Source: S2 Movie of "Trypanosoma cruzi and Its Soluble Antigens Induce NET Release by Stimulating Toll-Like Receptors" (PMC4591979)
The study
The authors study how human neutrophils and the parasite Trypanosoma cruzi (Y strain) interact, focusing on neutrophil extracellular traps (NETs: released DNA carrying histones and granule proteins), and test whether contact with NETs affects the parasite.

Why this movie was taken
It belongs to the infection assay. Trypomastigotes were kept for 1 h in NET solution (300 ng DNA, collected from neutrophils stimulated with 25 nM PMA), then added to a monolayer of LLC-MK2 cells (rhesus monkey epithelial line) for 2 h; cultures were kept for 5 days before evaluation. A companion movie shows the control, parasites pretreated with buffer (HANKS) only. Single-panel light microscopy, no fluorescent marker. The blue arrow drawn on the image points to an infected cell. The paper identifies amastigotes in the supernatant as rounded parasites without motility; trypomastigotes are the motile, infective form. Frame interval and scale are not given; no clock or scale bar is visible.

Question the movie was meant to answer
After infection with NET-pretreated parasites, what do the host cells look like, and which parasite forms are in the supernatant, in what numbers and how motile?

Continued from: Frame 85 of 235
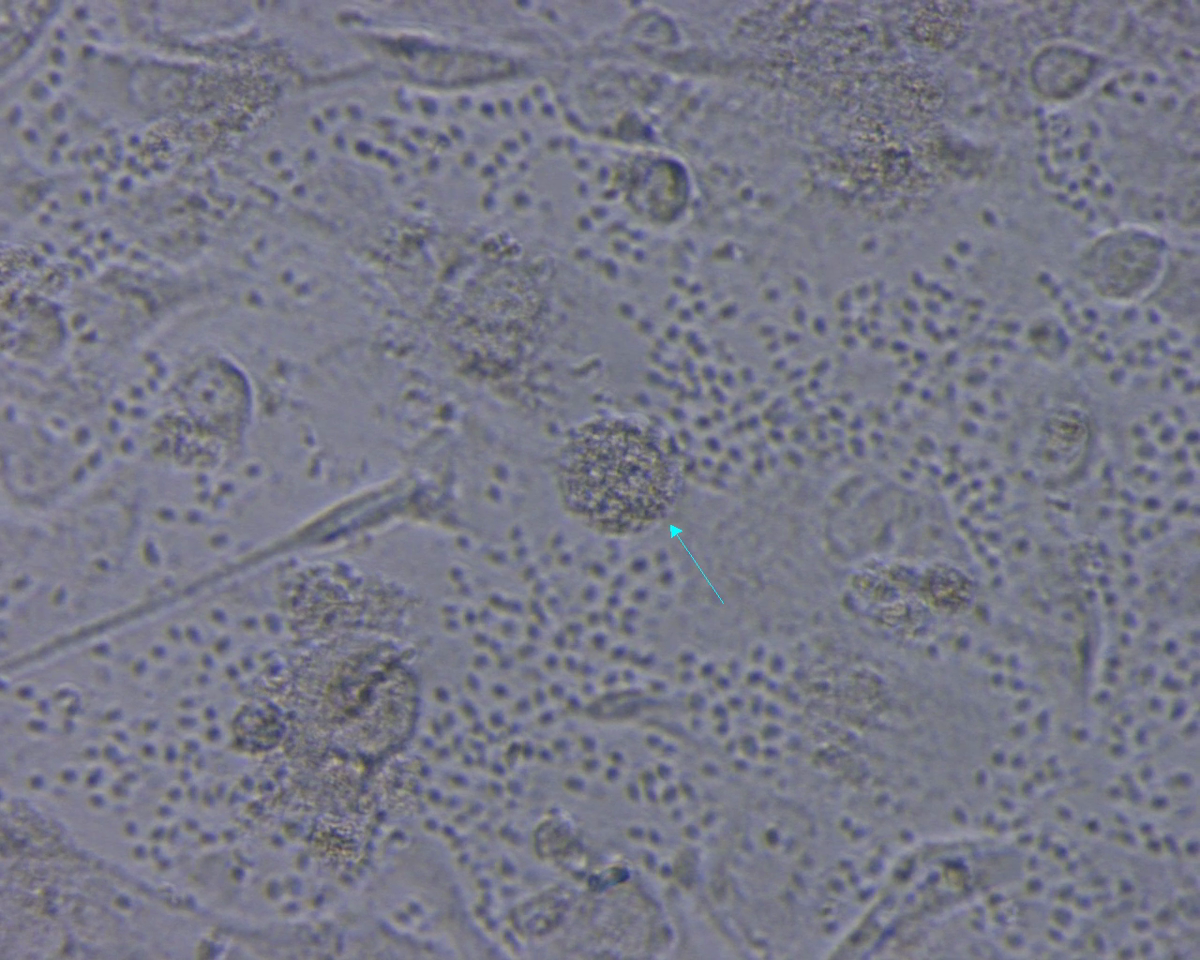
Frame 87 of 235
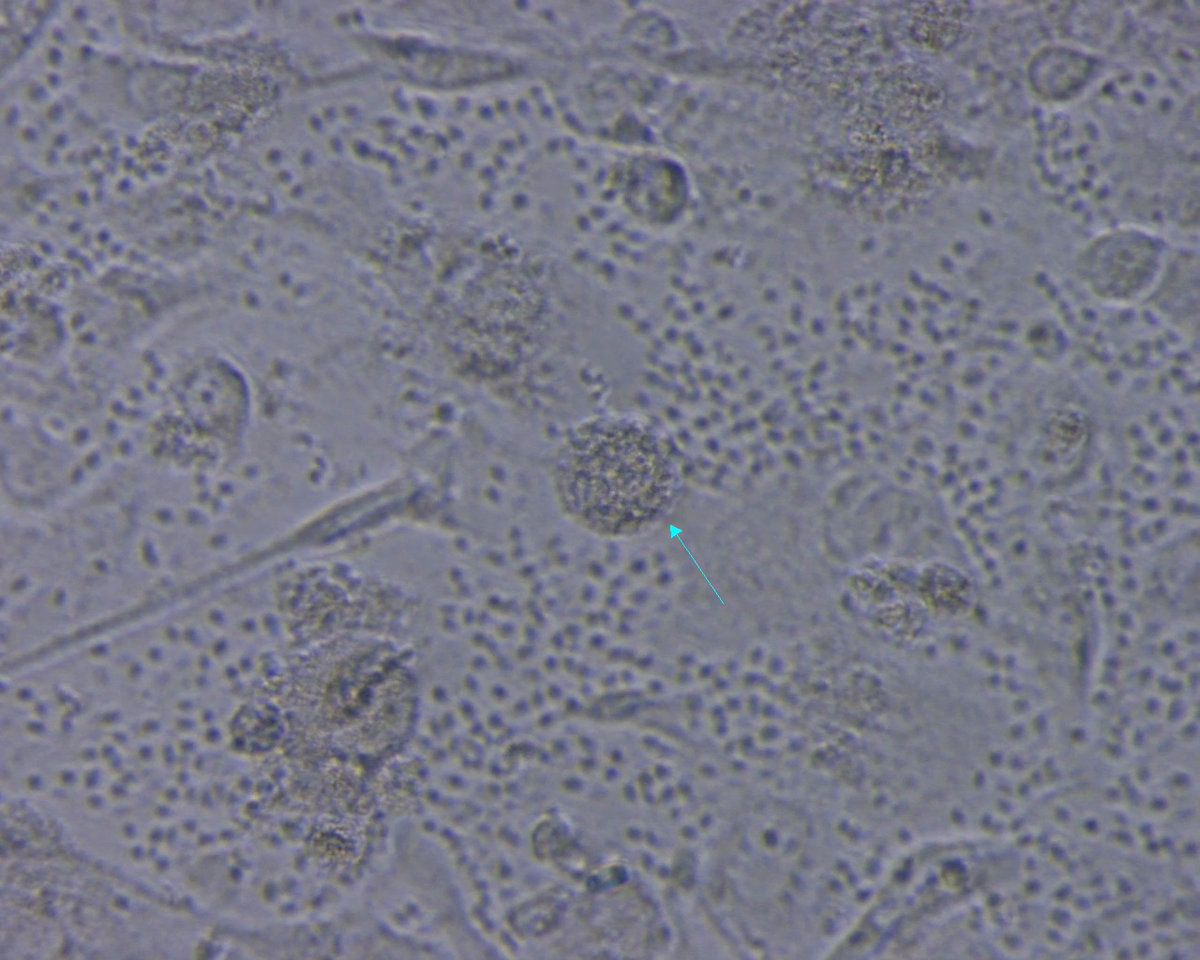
The free flagellates keep beating, and the one between the arrowed cell and its granular neighbour now changes direction as well as shape. Its S-shaped body, which lay across the gap, swings round within a frame to point toward the arrowed cell, then folds into a zigzag. Its flagellum is probably pivoting the body about a loose attachment. It could instead be nudging toward the cell, but it moves no more than about a body length. The small bent body nearest the cell's edge is probably a second parasite and not this one's leading end, and I see no contact that would suggest invasion.

The parasite between the large granular cell and the small spindle-shaped cell opens from a compact form into an arch, which supports coiling as the reason it looked short. The one beside the long spindle-shaped cell contracts, then bends again at the same spot.

The amastigote-like majority shows only the small shared shift. The arrowed cell's contents rearrange again, with its border still closed.

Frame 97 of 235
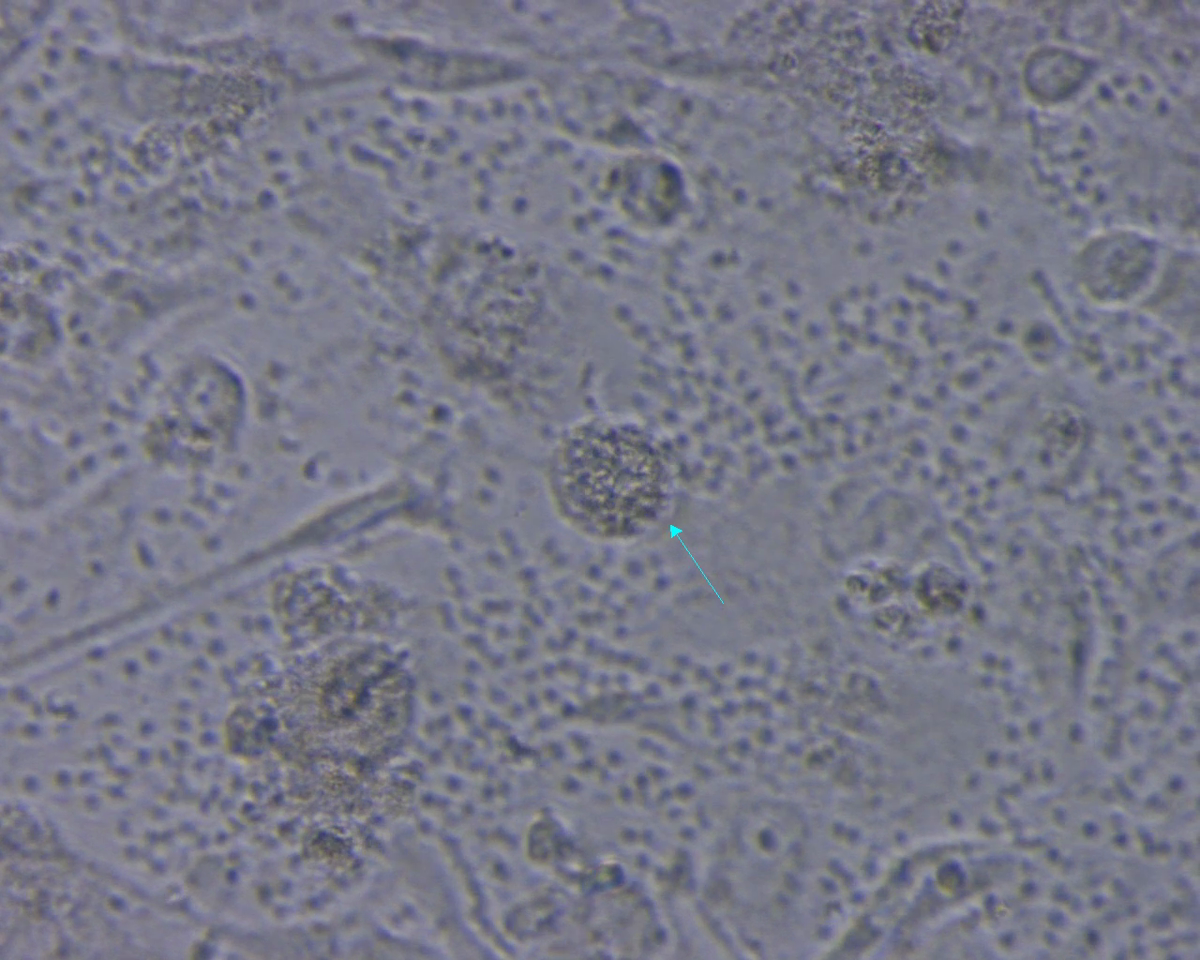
The free flagellates keep flexing without swimming away, so flagellar beating persists but still gives little net travel. The one between the large granular cell and the small spindle-shaped cell folds from its arch into a dark kink, fades to a thin, wavy line, then darkens again at the same spot, probably by coiling and rolling on a loose attachment. Near the arrowed cell, the zigzag parasite ends as a short, nearly straight body, with the second, compact one still between it and the cell. It has not advanced to the cell's edge, so pivoting now looks likelier than an approach. The one by the long spindle-shaped cell ends curled.

The arrowed cell's contents rearrange before the final focus shift, which supports live parasites moving inside. In the last frame the settled amastigotes blur while this cell's coarse granules stay distinct, probably because the rounded, packed cell stands taller than the monolayer. The slight elongation of some amastigotes there is blur, not conversion. No rupture or release is visible.

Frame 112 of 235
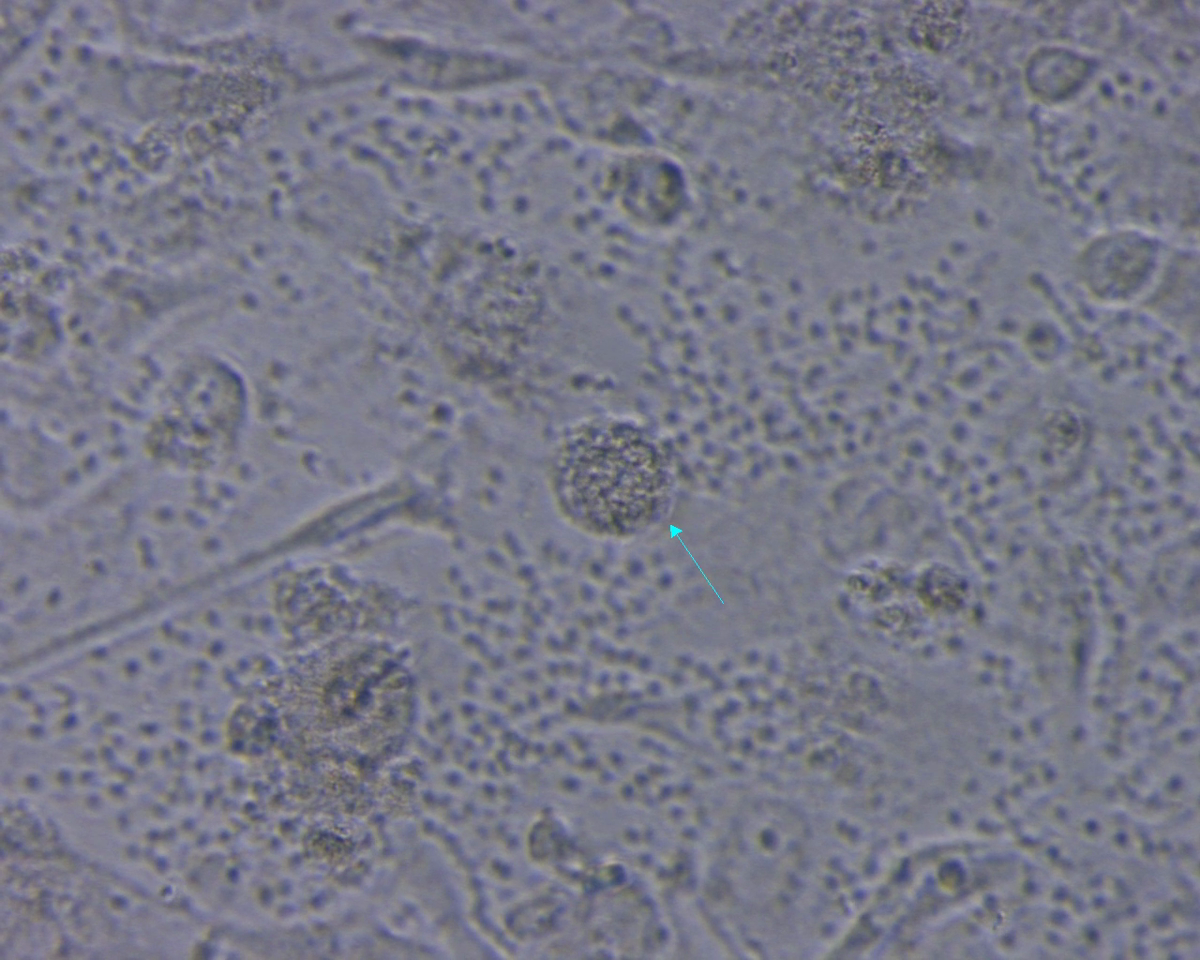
Near the arrowed cell, the free parasite swings through roughly a right angle, from a short upright body to a dark form lying across the gap, much as it lay before. The compact second parasite probably lies end to end with it by now, lengthening the outline. Turning back within about one body length still favours pivoting on a loose attachment over an advance to invade, although two overlapping parasites make single postures less certain.

The parasite between the large granular cell and the small spindle-shaped cell stays compact and dark at first, then thins into a faint, wavy line that is hard to pick out from its neighbours by the end. It is probably uncoiling and tilting, not departing. The one by the long spindle-shaped cell curls into an arch, stretches and ends short and bent.

As focus partly returns, the settled amastigotes look round again in the same arrangement, confirming that their brief elongation was blur. The arrowed cell's contents keep reshuffling within a closed border, even while focus is steady, and no parasites visibly escape.

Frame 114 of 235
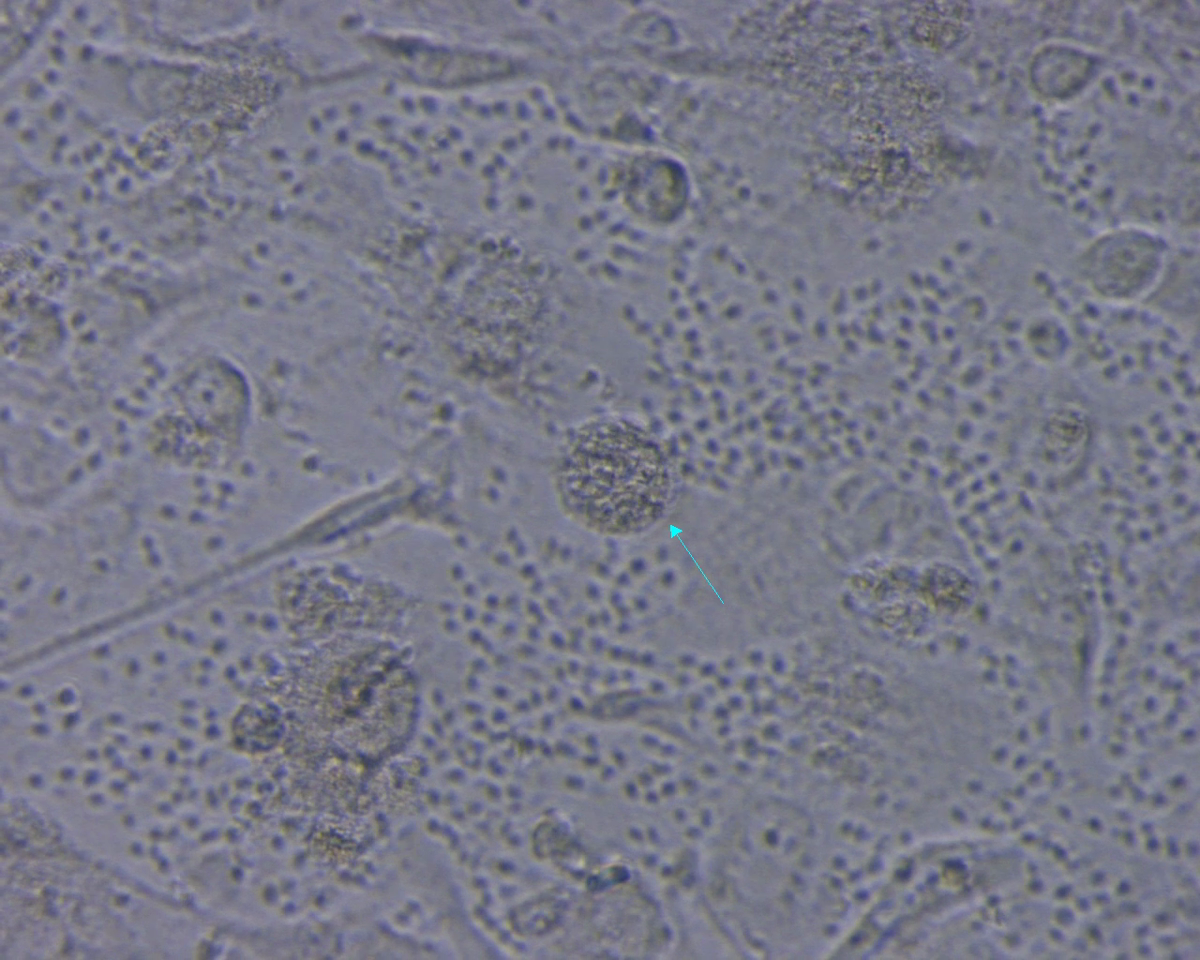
The free flagellates are still beating in place, and the three easiest to follow all change posture within two frames, so their flagella remain active without moving them away. Near the arrowed cell, the dark form lying across the gap separates into a compact body and an upright zigzag, then ends with a rounded part and a fainter piece beside it, as expected if two parasites lie there and each coils or tilts. Between the large granular cell and the small spindle-shaped cell, the faint parasite darkens into a kinked body and stays there, which supports rolling over departure. The one beside the long spindle-shaped cell goes from a bent form to a hook to a compact dot.

As focus sharpens, the settled majority appears as separate, round to oval bodies in the same arrangement, which fits non-motile amastigotes. The arrowed cell's contents change pattern within a closed border, and far more than its granular neighbours do under the same focus change, so movement inside it probably continues. No rupture or release is visible.

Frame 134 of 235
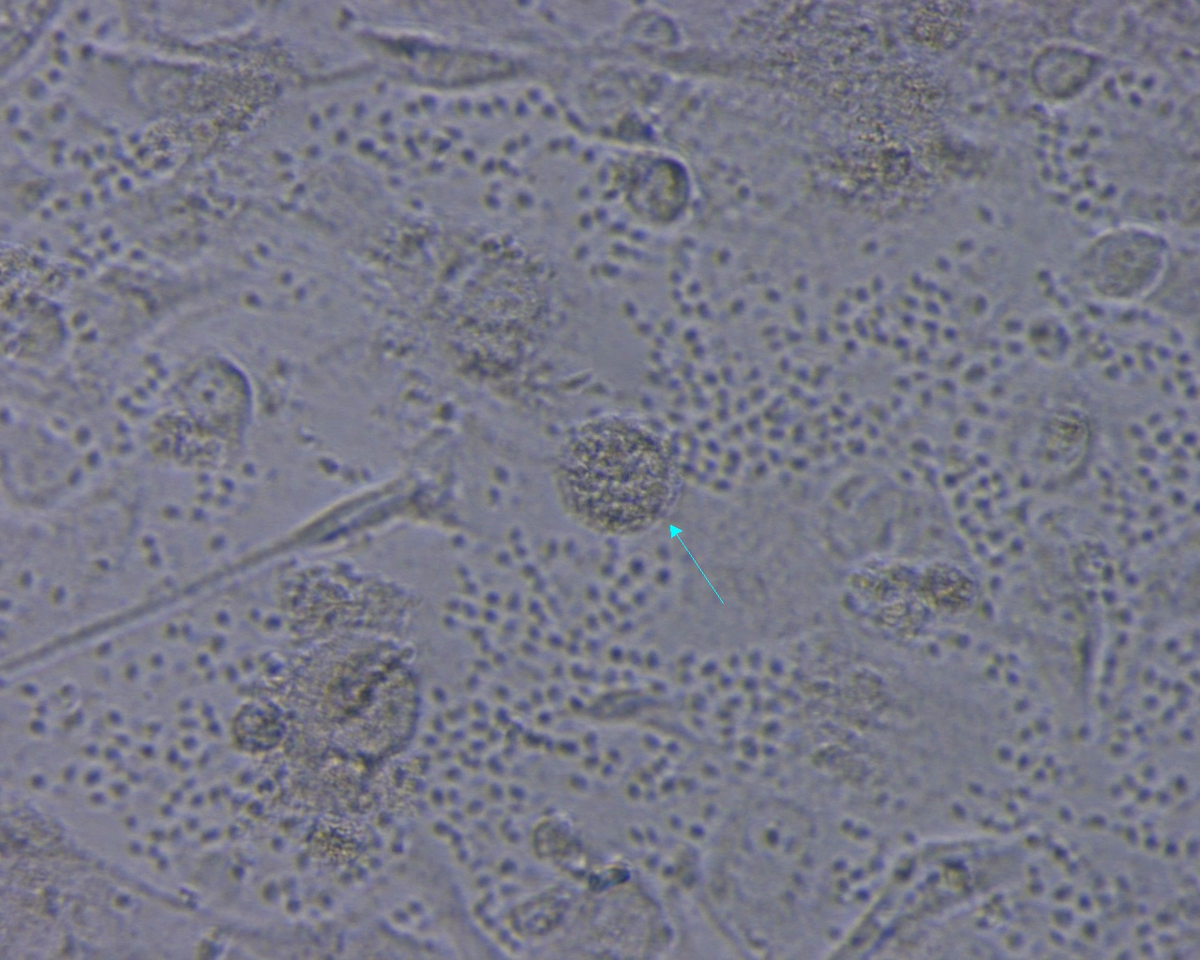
The scattered free parasites keep beating with little travel, and the coiled or tilted one near the arrowed cell has not lost its flagellate form: its rounded shape gives way to a slender body lying obliquely in the gap, with a second bent body beside it. The one beside the long spindle-shaped cell is very active, opening from a compact dot through a zigzag and hook to an S-shape, then shortening again on the same spot. Between the large granular cell and the small spindle-shaped cell, the parasite coils into a small ring, then ends as a dark, wavy line among the still bodies. Repeated bending with little displacement still suggests loosely attached or weakened trypomastigotes, and this movie alone cannot tell which.

The amastigote-like majority keeps its arrangement. The arrowed cell's granules rearrange between frames while the settled parasites around it stay comparably sharp, so the internal movement is not an effect of focus. Its border remains closed, with no visible release.

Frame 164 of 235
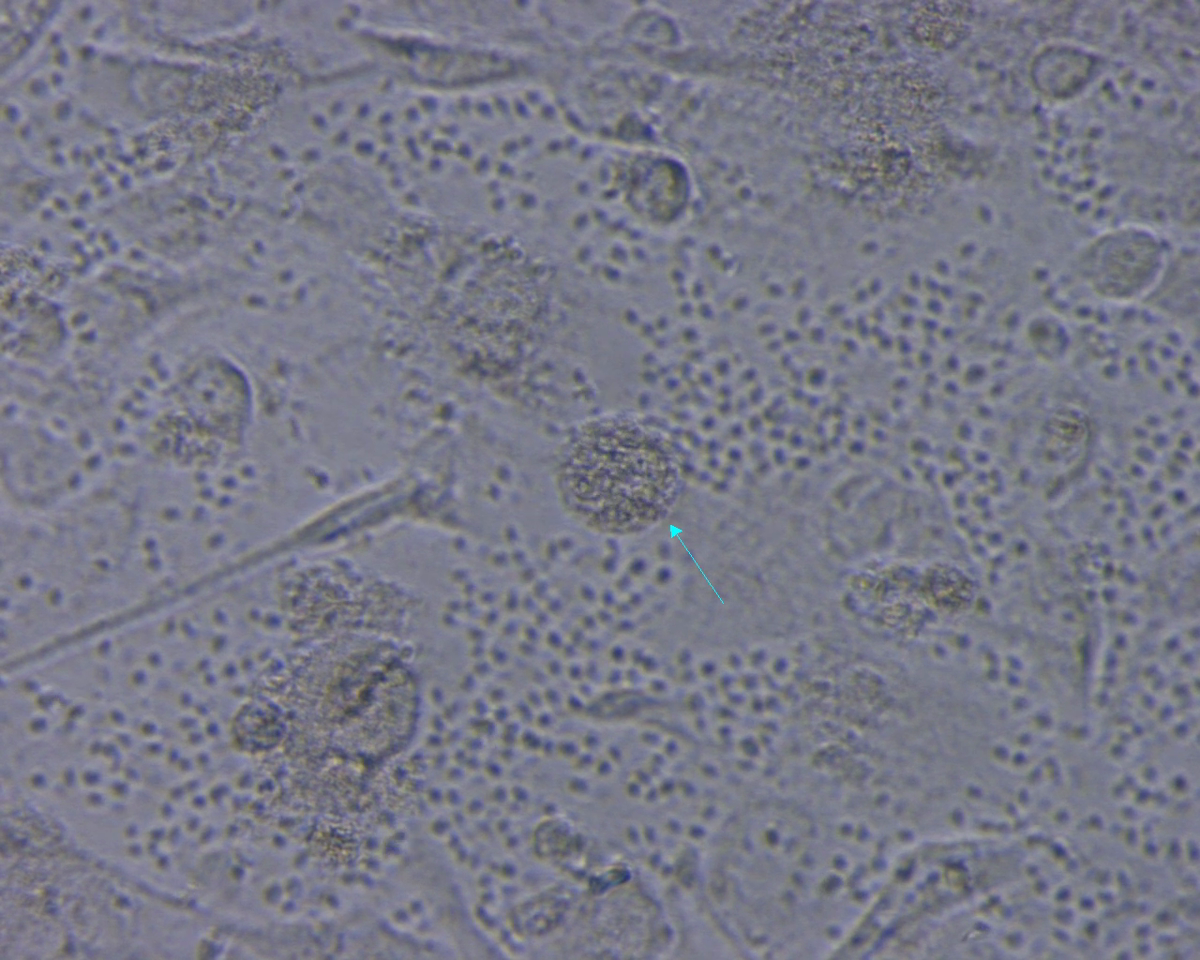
The free flagellated parasites are still alive and bending, most of them in place. The one between the large granular cell and the small spindle-shaped cell goes from a dark, wavy line to a kinked body, then to a bright, thin crescent that fades, and ends short and dark. The switch from dark to bright while its still neighbours look unchanged suggests that its own beating rolls or lifts it through focus. Near the arrowed cell, the two neighbouring bodies draw out into a line across the gap, then end compact; the parasite by the long spindle-shaped cell alternates between short and extended postures.

A small bright crescent also appears by the end beside an elongated host cell bordered by amastigotes. A thin body there has been changing shape throughout the interval, so this is another flagellate tilting into view.

The amastigote-like majority keeps its arrangement, so non-motile forms still dominate. The arrowed cell's contents keep reshuffling inside a closed border. Its parasites therefore probably remain active, without visible release.

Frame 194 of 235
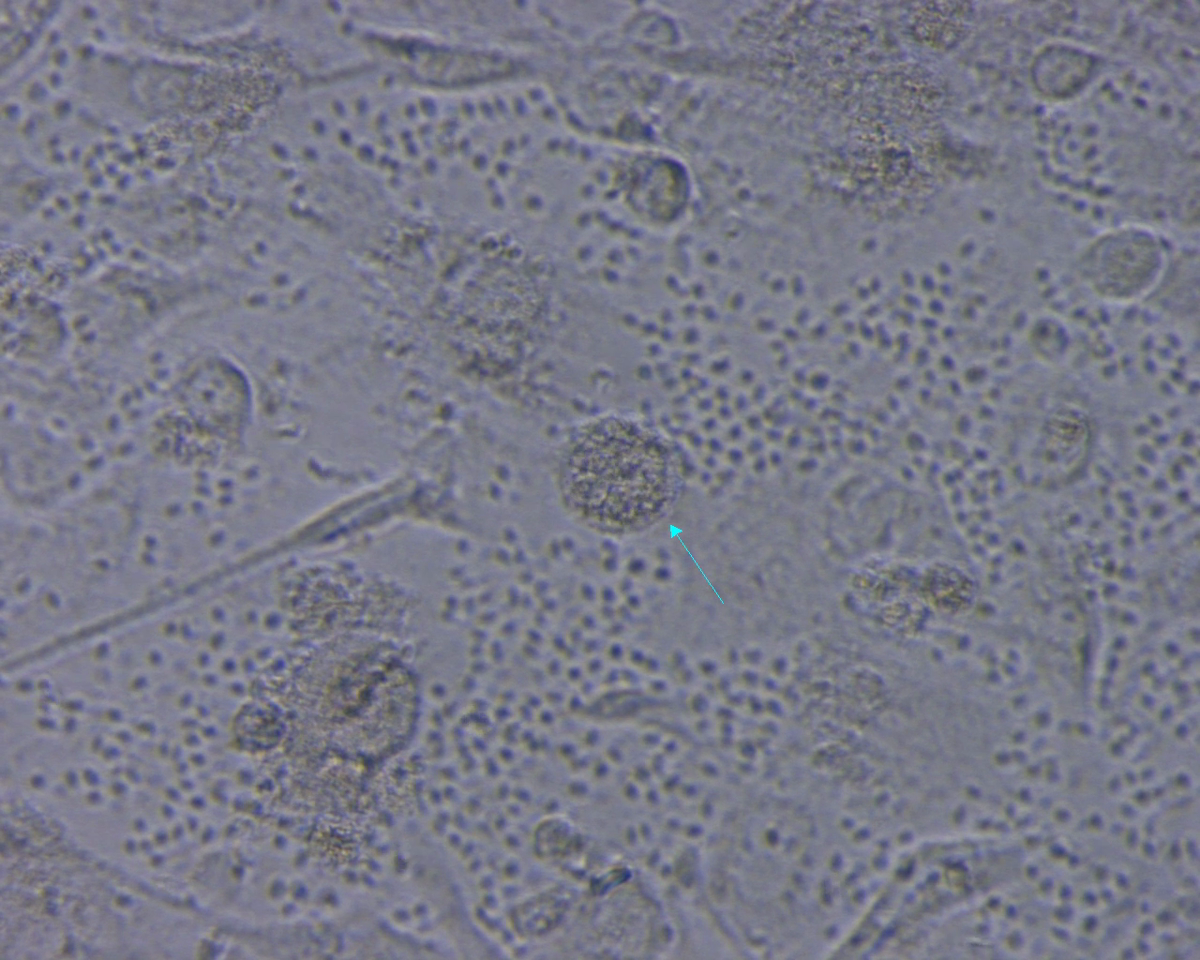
The free flagellates are still beating without swimming off, now well into the recording, so their lack of progress looks lasting rather than a pause. Beside the long spindle-shaped cell, the parasite alternates between compact and extended forms and ends extended at the same spot. The one between the large granular cell and the small spindle-shaped cell stretches into a dark, wavy line, then coils into what looks like a small ring; it has shifted gradually among its still neighbours, by about its own length. Near the arrowed cell, a third repeatedly darkens into a zigzag and ends curled and faint, with a second body between it and the cell. Loose attachment or weakened propulsion remain the likeliest reasons.

The flagellate beside the elongated host cell keeps changing shape, turning from bright to faint and back as it tilts.

The amastigote-like majority keeps its arrangement. The arrowed cell's contents reshuffle repeatedly inside a closed border, consistent with live parasites, but no release or host cell rupture is visible.

